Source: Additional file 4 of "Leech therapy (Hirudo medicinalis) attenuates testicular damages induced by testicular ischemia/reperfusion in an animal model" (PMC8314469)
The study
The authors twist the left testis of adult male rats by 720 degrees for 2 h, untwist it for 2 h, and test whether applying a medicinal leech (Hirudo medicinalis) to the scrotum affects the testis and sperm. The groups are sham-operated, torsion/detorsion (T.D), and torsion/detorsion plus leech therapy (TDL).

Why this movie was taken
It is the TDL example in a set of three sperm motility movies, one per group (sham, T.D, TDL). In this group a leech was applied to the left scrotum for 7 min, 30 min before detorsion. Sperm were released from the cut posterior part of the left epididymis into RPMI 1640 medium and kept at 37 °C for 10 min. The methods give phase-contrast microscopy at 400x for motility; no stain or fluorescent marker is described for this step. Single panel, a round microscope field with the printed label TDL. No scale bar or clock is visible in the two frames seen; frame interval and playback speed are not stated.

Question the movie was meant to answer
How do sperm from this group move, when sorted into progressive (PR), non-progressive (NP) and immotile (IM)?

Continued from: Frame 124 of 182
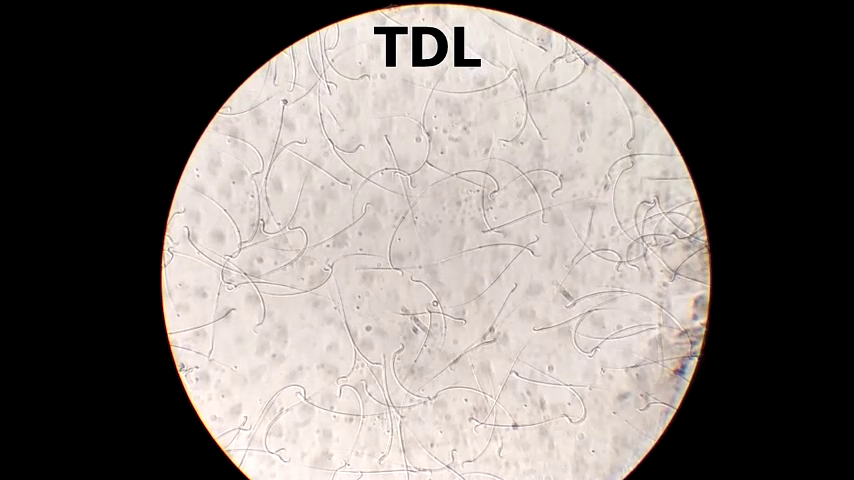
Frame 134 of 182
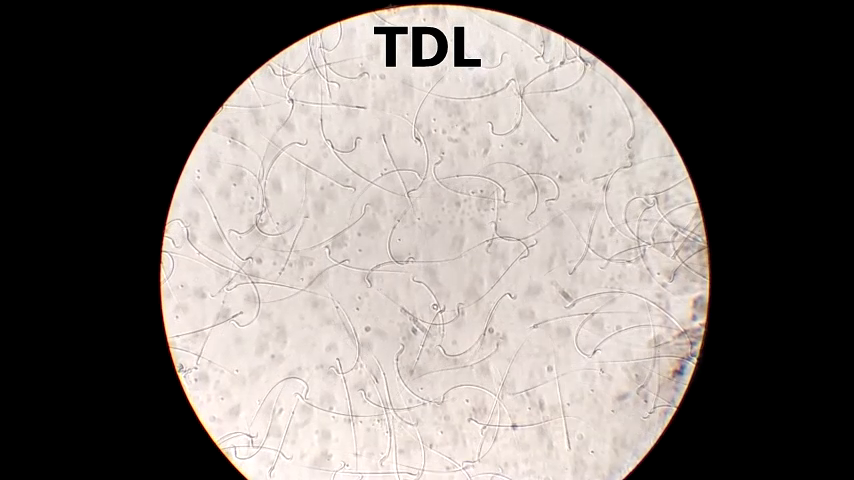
Several sperm pass through bend and release over these ten frames, so their axonemal dyneins keep working, though within so short a span the strokes mostly swing heads. In the left cluster, one arched cell uncurls early and extends its hooked head inward. A second arch holds until about frame 129, fades, and a straighter segment then appears nearby, probably the same cell opening while partly out of focus. Just below, a J-shaped cell deepens its hook slowly over the interval, so strokes differ in speed between neighbours.

The recent PR candidate pointing out below the cluster curves toward the field edge, then straightens again. Its head ends only slightly further out and its axis has swung, so any progress is small and PR stays unproven. The left-edge sperm bends and is straight again by about frame 133, its head another small step inward.

The pair right of the empty patch is bent for most of the interval, so its head positions cannot be compared fairly with the last straight phase. The hooked cell below the patch keeps its shape and position, further supporting IM, or perhaps a tethered, quiescent cell.

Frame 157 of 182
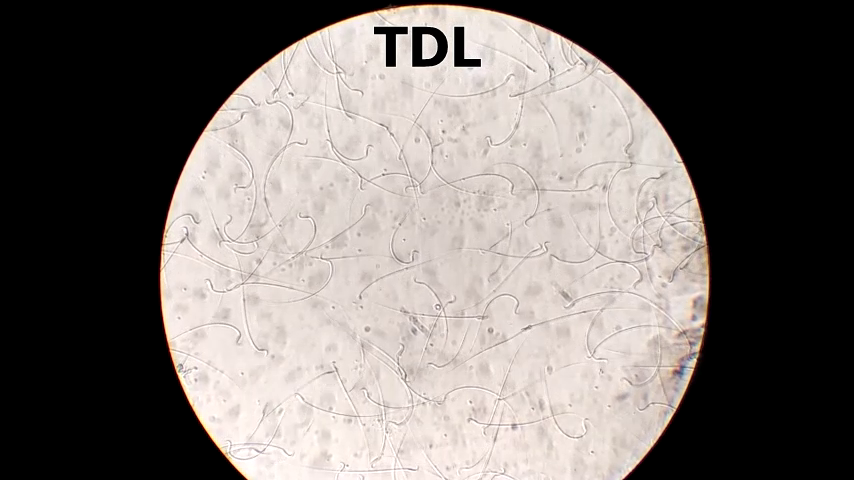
Several axonemes finish a bend in one direction and begin the next, so dynein sliding still alternates between the two sides of the tail. The J-shaped cell below the left cluster is the clearest: its hook deepens until about frame 142, fades, then points nearly straight into the empty patch by 149, and by 157 its front end has begun to curve the other way. The slow bend and quicker release suggest an asymmetric beat, though the fade hides the fastest part. Its head moves far, but mostly because the cell uncurls, so PR is unproven.

At the left edge, a straight sperm bends its front end into an arc and its head swings sideways; at lower right, another gradually builds a J. One of the pair right of the empty patch is straight near frame 145, its head again further from the left cluster.

Near the bottom left, the cell that had curled over opens to nearly straight between 145 and 157, so its long hold was not loss of motility. Its head now lies about half a head-plus-midpiece length beyond its last straight phase, near frame 113, making it one of the better slow PR candidates. The hooked cell it had approached stays fixed, strengthening its IM reading.

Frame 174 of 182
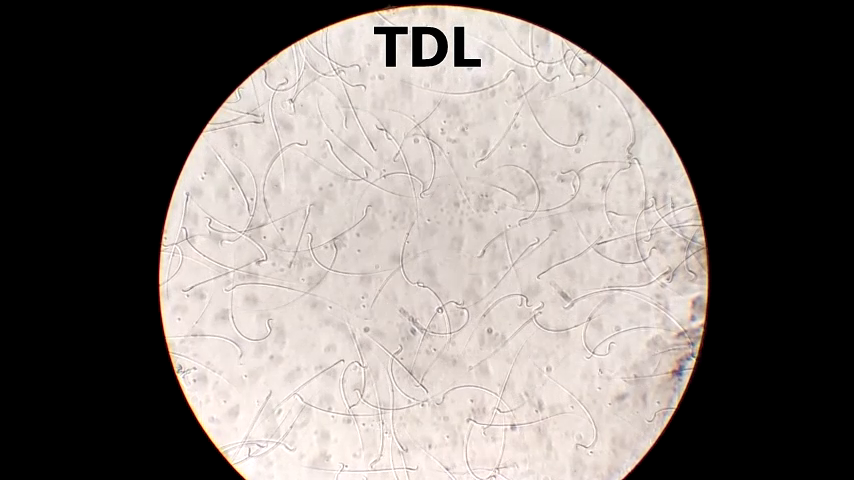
The beat of the cell below the left cluster now reaches its opposite side, so both sets of axonemal doublets can be driven to slide. Its front curls from nearly straight into a deep J by about frame 165, then tightens little through 174, while the tail behind stays anchored. This bend builds quickly and then holds, so the asymmetry is more than the slow bend and quick release described earlier. Its large head swing fits NP, and tethering could contribute.

Near the left edge, an arched sperm opens almost straight by 165, then bends again; its head ends displaced sideways. Near the centre, a hooked cell straightens by 163 and curves again, with its head further along. Its final curve is shallower, so unbending explains part of that gain, and PR is provisional.

The hooked cell below the patch still keeps its place while neighbours beat, supporting IM.

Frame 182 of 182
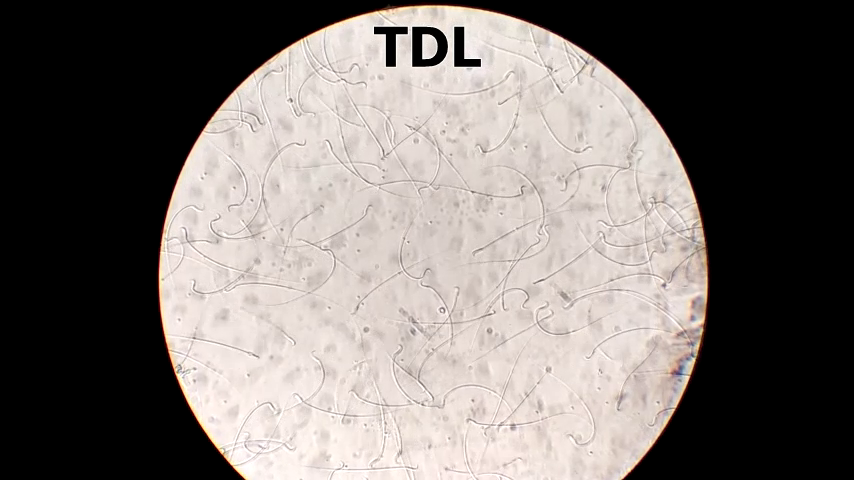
Several axonemes release one bend while neighbours build another, so dynein sliding continues to the end of the movie. The J-shaped cell below the left cluster holds its hook until about frame 178, fades, and by 181 only a straighter front segment is visible, probably the same cell uncurling partly out of focus. This again fits a held bend followed by quick release. Near the bottom left, two straight sperm curl their front ends into hooks more gradually, their heads swinging sideways. The hooked cell they flank still keeps its place, supporting IM.

At the left edge, an arched sperm fades and reappears straight, its head only a little further in. Counted from its straight phase at frame 24, such small steps add up to slightly more than its own head-plus-midpiece length, well beyond the drift of nearby specks, so this cell fits slow PR.

Overall, this field holds slowly advancing sperm, many that beat without proven travel, and some IM candidates. Tethering, crowding or altered energy or calcium could each limit progress. One field cannot credit any of this to the leech.

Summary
Mature rat sperm swim when axonemal dynein, powered by ATP, slides microtubule doublets and bends the tail. Within the first frames, several TDL sperm flex, so their motors still work after torsion and treatment. Full bend reversals recur throughout (15–24, 44–65, 82–105, 124–182), with neighbours at different phases. Below the left cluster, one cell deepens a J-shaped bend to about frame 142, is nearly straight by 149, curves the opposite way into a deep hook by about 165, and probably releases it by 181.

Some beating cells also gain ground when their straight phases are compared. A left-edge sperm (24–181), an upper-left sperm (7–169), a bottom-left sperm (16–174) and a crossing pair below the left cluster (11–161) each advance by roughly one to 1.7 head-plus-midpiece lengths. Typical loose specks drift about a fifth of that length over 150 frames, the fastest about three quarters. One central sperm advances against this drift (46–106). Beside them, at least six sperm heads stay put from start to end, including the hooked cell below the lower-left empty patch and the straighter upper-centre cell. Activity neither clearly rises nor stops.

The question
The movie answers this partly. All three classes appear to be present. The cells listed above fit slow PR, although drift adds something to most of them and crossing tails leave some identities uncertain. Many other active sperm fit NP, bending repeatedly without proven travel. A smaller set fits IM, although tethered or quiescent living cells could look the same. I cannot give percentages or speeds: crossing cells lose identity, focus changes, and frame interval and scale are unknown. In the companion examples, the sham field beats about as vigorously as this one, whereas nearly all sperm in the T.D field keep their shape and place. That contrast fits better-preserved motility with leech treatment, but one field per group cannot show a leech effect.

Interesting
1. Some beats are uneven: a deep J builds, holds, then releases (134–182). This could reflect calcium-dependent asymmetry or low ATP. I am moderately sure of the held bends, but less sure of quick release because camera shake and compression can hide intermediate shapes. High-speed uncompressed imaging with calcium and ATP measurements, in all three groups, would test it.

2. Large strokes buy little travel: the left-edge sperm gains only about a seventh of its head-plus-midpiece length between successive straight phases, and several fronts swing while the rear tail stays nearly still (65, 105, 174). Drag from glass, debris or crowding may slow potential swimmers. I am fairly sure of the pattern, not the cause. Dilute samples in deep, non-stick chambers, with beads to subtract flow, should speed travel if attachment is limiting.

3. Still cells lie among vigorous neighbours in the same medium, so the difference probably lies within each cell or its attachment. They could be dead, energy-depleted or not yet activated. My confidence in the cause is low. Viability and mitochondrial-potential dyes, followed by bicarbonate or a cAMP analogue, would separate these possibilities.

